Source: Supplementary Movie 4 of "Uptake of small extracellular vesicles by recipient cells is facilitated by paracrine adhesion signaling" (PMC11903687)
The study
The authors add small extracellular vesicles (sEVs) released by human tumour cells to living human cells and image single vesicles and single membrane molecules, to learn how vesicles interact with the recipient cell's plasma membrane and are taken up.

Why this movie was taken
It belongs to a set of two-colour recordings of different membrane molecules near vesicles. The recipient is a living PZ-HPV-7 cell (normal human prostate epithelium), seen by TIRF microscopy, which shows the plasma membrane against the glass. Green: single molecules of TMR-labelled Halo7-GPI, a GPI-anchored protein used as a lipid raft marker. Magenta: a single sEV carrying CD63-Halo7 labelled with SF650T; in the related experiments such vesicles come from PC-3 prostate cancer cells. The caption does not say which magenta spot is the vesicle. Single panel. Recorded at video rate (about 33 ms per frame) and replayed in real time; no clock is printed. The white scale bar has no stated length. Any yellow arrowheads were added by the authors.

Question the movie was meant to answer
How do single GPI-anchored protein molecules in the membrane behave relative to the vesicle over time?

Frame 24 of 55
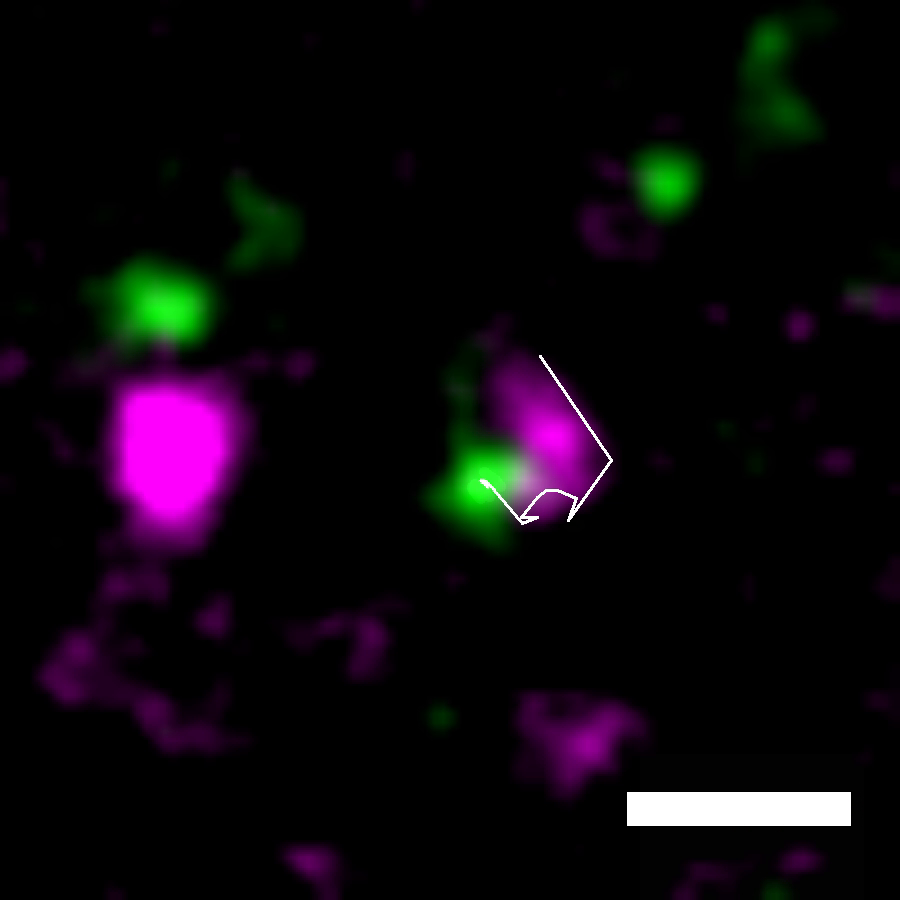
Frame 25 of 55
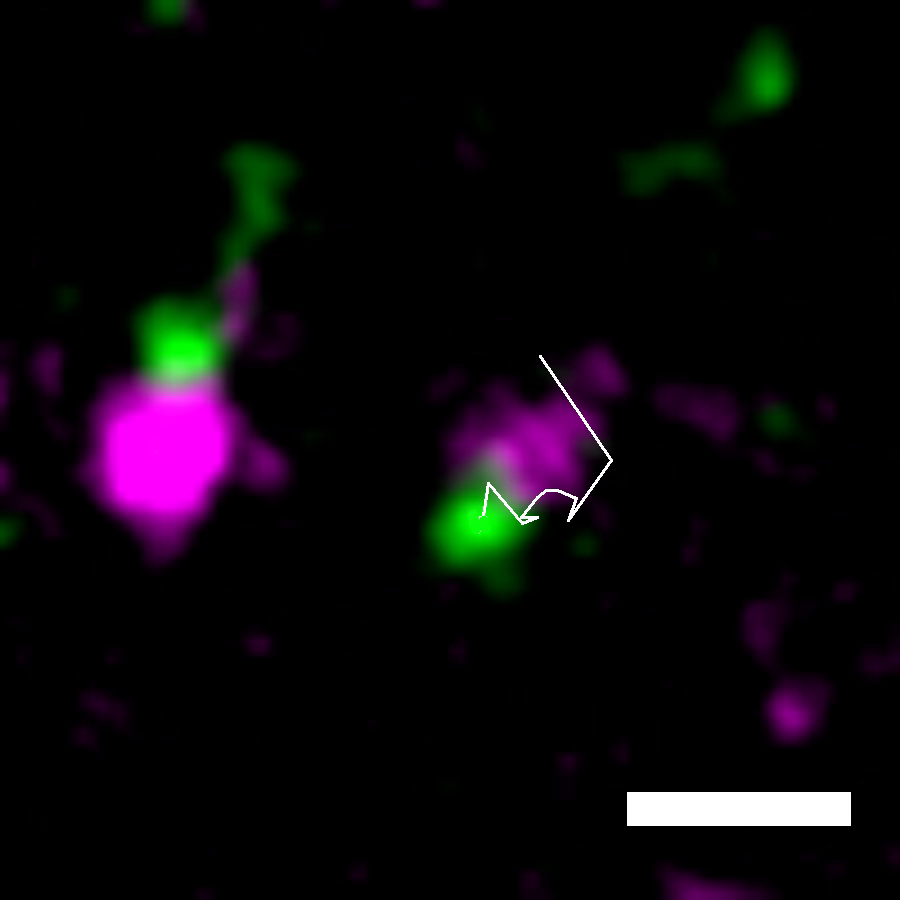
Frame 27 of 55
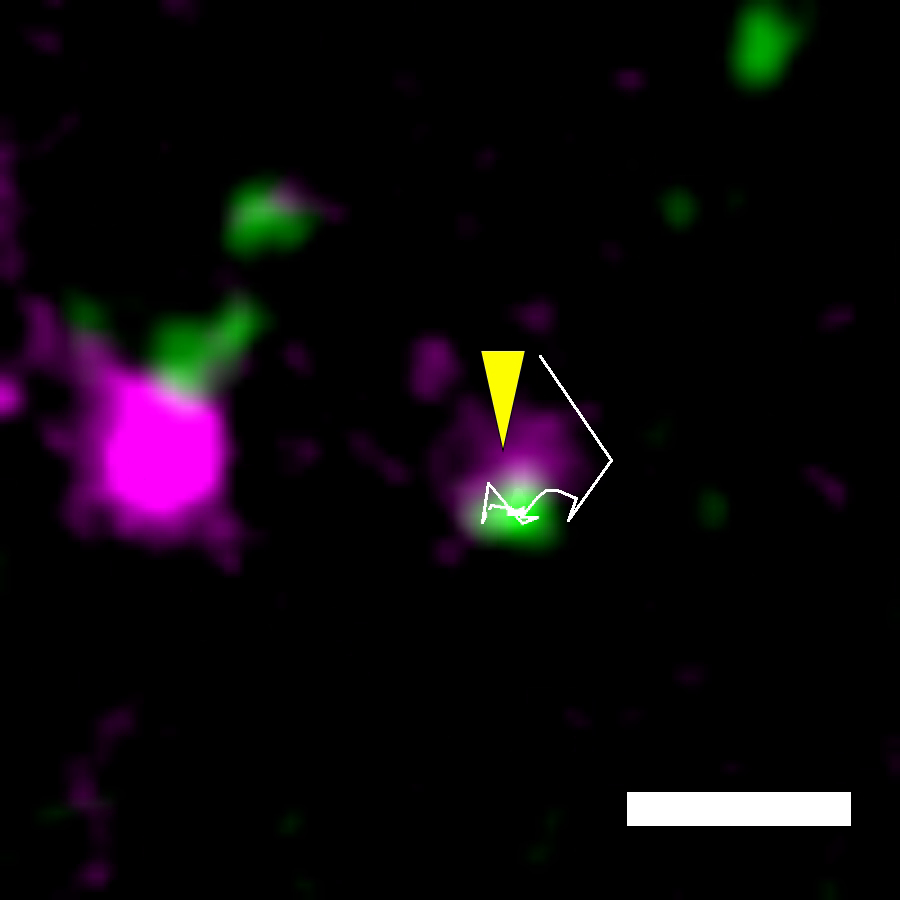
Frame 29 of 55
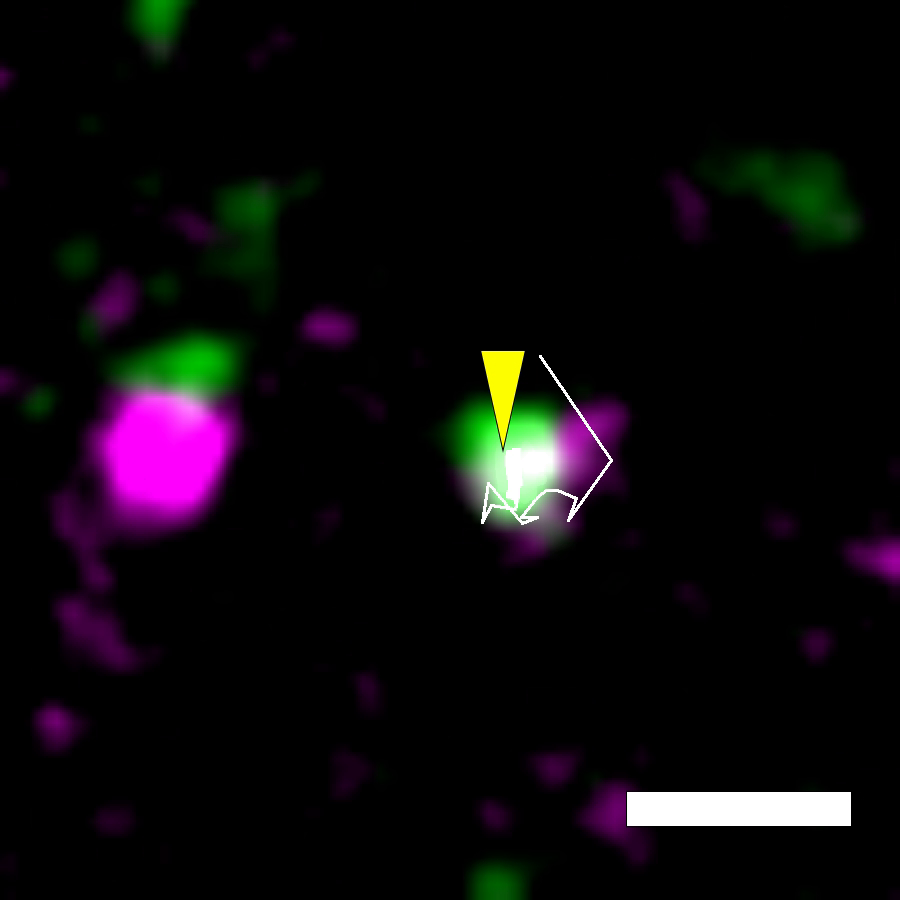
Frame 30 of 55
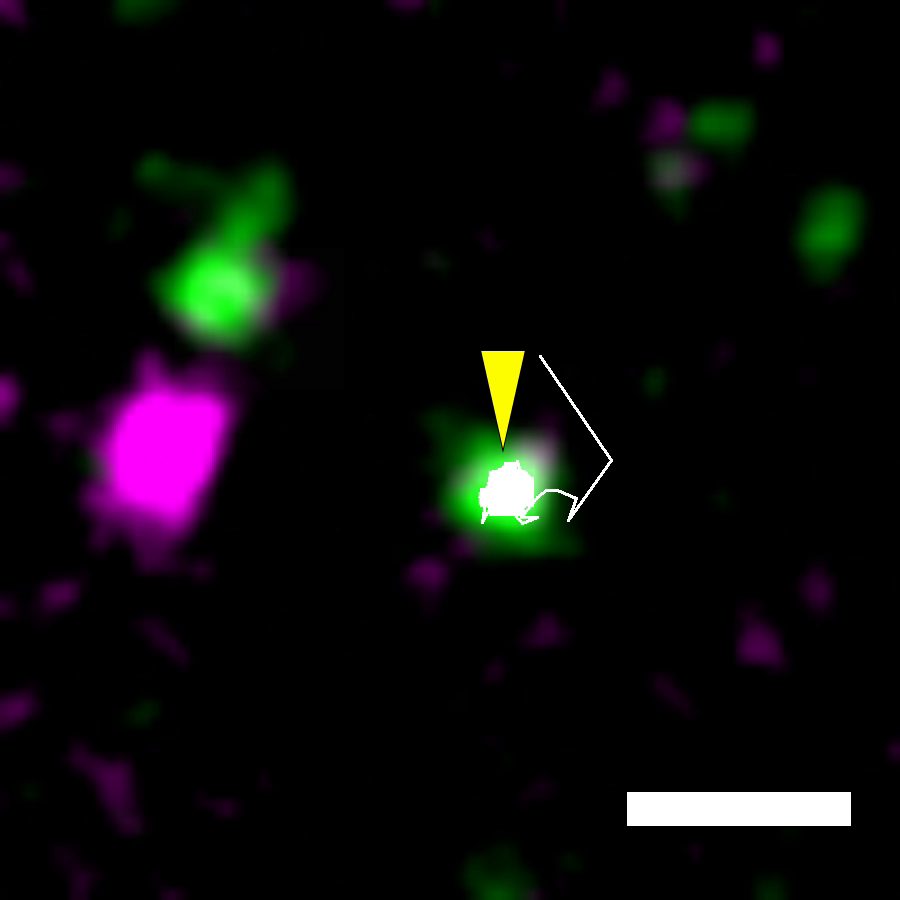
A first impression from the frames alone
A dim GPI site without a vesicle is reoccupied for about a second and is where a GPI molecule from the bright source lands. Seen: a faint Halo7-GPI signal recurs at nearly the same place in most frames from 24 to 55 (for example 24, 26–33, 35, 36, 39–43, 45, 46, 50, 53, 55), usually scattering by only tens of nanometres. It is missing or doubtful in a few frames, such as 34 and 49. The strong GPI signal leaving the bright CD63 source in 30–31 ends essentially on this site, which flares at 31 and is dim again by 32. The notes treated these as unrelated molecules passing by. Inference: this is either one slow, dim molecule or a membrane spot that repeatedly holds GPI molecules, with 31 as two molecules briefly sharing it. It lasts about as long as the stay at the dim CD63 patch, so it is a built-in control: a stay of about a second need not require a detectable vesicle. An unlabelled vesicle, a caveola-like pit, or dye stuck to glass are rivals.

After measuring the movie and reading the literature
Faint fixed green spot away from the vesicles
In one 1.4-second clip, a weak spot in the GPI-protein colour stays at one place away from both visible vesicles in at least 34 of 41 frames and is overlapped once by a bright molecule; it may be a stationary dim molecule, a membrane pit or simply background dye.

Does the cell membrane hold GPI-anchored protein where there is no vesicle? In Movie 4 a faint spot suggests so, but what the spot is cannot be tested with this file: there are no unclipped frames, no cell-free glass control and no caveolin or membrane marker.

What is seen: a weak green spot lies 586 nm from the bright CD63 source and 837 nm from the dim CD63 patch, with background magenta. A peak falls within 75 nm of it in 34-36 of 41 image frames; random shifts of the detections never gave more than 10. The stage did not drift. The first reader's start is wrong: the spot is there in 8 of 9 frames before frame 24, so its stay is at least 1.37 s with neither beginning nor end recorded. It is also not special to its position, since two other vesicle-free places exceed the chance maximum, with 26 and, marginally, 11 of 41 frames.

What it is remains inference. The signal averages about one tenth of a freely moving GPI spot, and only 1 of 41 frames reaches full brightness. No significant frame-to-frame memory is found, and the variation is near that expected of a dim steady source. Those points favour one fixed weak emitter, at about even odds. Against it, the strength changes through the clip (p = 0.01-0.02, epochs chosen afterwards), which blinking, depth change or successive visitors could produce. Repeated capture by a pit or caveola is the main rival: these cells carry many caveolae that gather GPI, though shown only after antibody crosslinking (Supplementary Fig. 11). An immobile GPI molecule and stuck dye cannot be separated.

The frame-31 arrival is one event. A bright molecule that had stayed 100-367 nm from the CD63 centre appears 49 nm from the site after its longest step and is gone one frame later. The flare is no brighter than the mover alone, and the site is not brighter afterwards. The low chance estimate (under 2%) was made after choosing the event.

The paper measures GPI density around vesicles (Fig. 6b; Supplementary Fig. 10). I found no analysis of dwell away from them in the parts read. Its averaged enrichment is not challenged by one spot. Seconds-long immobilisation of GPI proteins without vesicles is published (PMC5691105), and membrane topography can mimic GPI clusters (PMC11217499). The useful residue is a caution: in this clip, a one-second stay of green signal does not by itself point to a vesicle.

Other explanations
1) A membrane place that repeatedly captures different GPI molecules, for example a caveola or other pit (about 0.3). FOR: uneven strength, gaps, the frame-31 overlap, 2 other recurrent places; Supplementary Fig. 11 shows these cells carry many caveolae that gather GPI, but only after antibody crosslinking. AGAINST: only 1 of 41 frames has full brightness; no rise after the overlap (mean 259 in 24-29, 124 in 32-37). Untested: no caveolin channel. 2) Stuck dye or fixed background: part of the best explanation, inseparable from an immobile GPI molecule here. 3) A CD63-negative or unlabelled vesicle (about 0.1): magenta is at background, but such a vesicle would be invisible. 4) Membrane topography giving a false cluster (about 0.05; PMC11217499). 5) Noise or camera-pixel defect (under 0.05): rejected by the shift test; the spot is broad (sigma 43 x 40 nm in the mean, free spots 50-61 nm). Separately, directed landing of the frame-31 molecule: 1 event; step model gives 0.5-1.7% for landing within 50 nm, but chosen after seeing it, and the link 30 to 31 is itself inferred.

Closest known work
Nearest, opened (passages): PMC5691105. Single non-engaged prion protein and Thy1, both GPI-anchored, show intermittent immobilisation for a few seconds within 24 nm in CHO-K1 cells; it also cites Thy1 immobile about 20% of the time in HeLa and CD59-cluster STALL (0.57 s, about 50 nm). Same: GPI held for about a second in tens of nm without a vesicle. Differs: many tracks, 8 ms frames, no added sEVs, no site shared between molecules shown in what I read. Left as new: only that such a spot lies in this field near sEVs. Opened (passages): PMC11217499, CD59 clusters vanish after correcting for membrane topography. Abstract only: PMC7563750, PMC5712066, PMC11106487: induced CD59 clusters; confined GPI nanoclusters of 65-70 nm.

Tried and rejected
Noise: rejected by shift test and by empty windows (99th percentile 36, site median 84; one empty window reached 141). Some control windows scored as high as the site because they touched the scale bar or the second spot. Drift: rejected. Duplicate frames: none in the image part of Movie 4; three in Movie 5. Bleed-through from a dim vesicle: no magenta excess. Two-molecule summation in frame 31: not seen, saturated. One-step bleaching: no clean step visible, trace too clipped to decide. Strictly constant source: disfavoured. One freely diffusing molecule: incompatible with the small scatter.

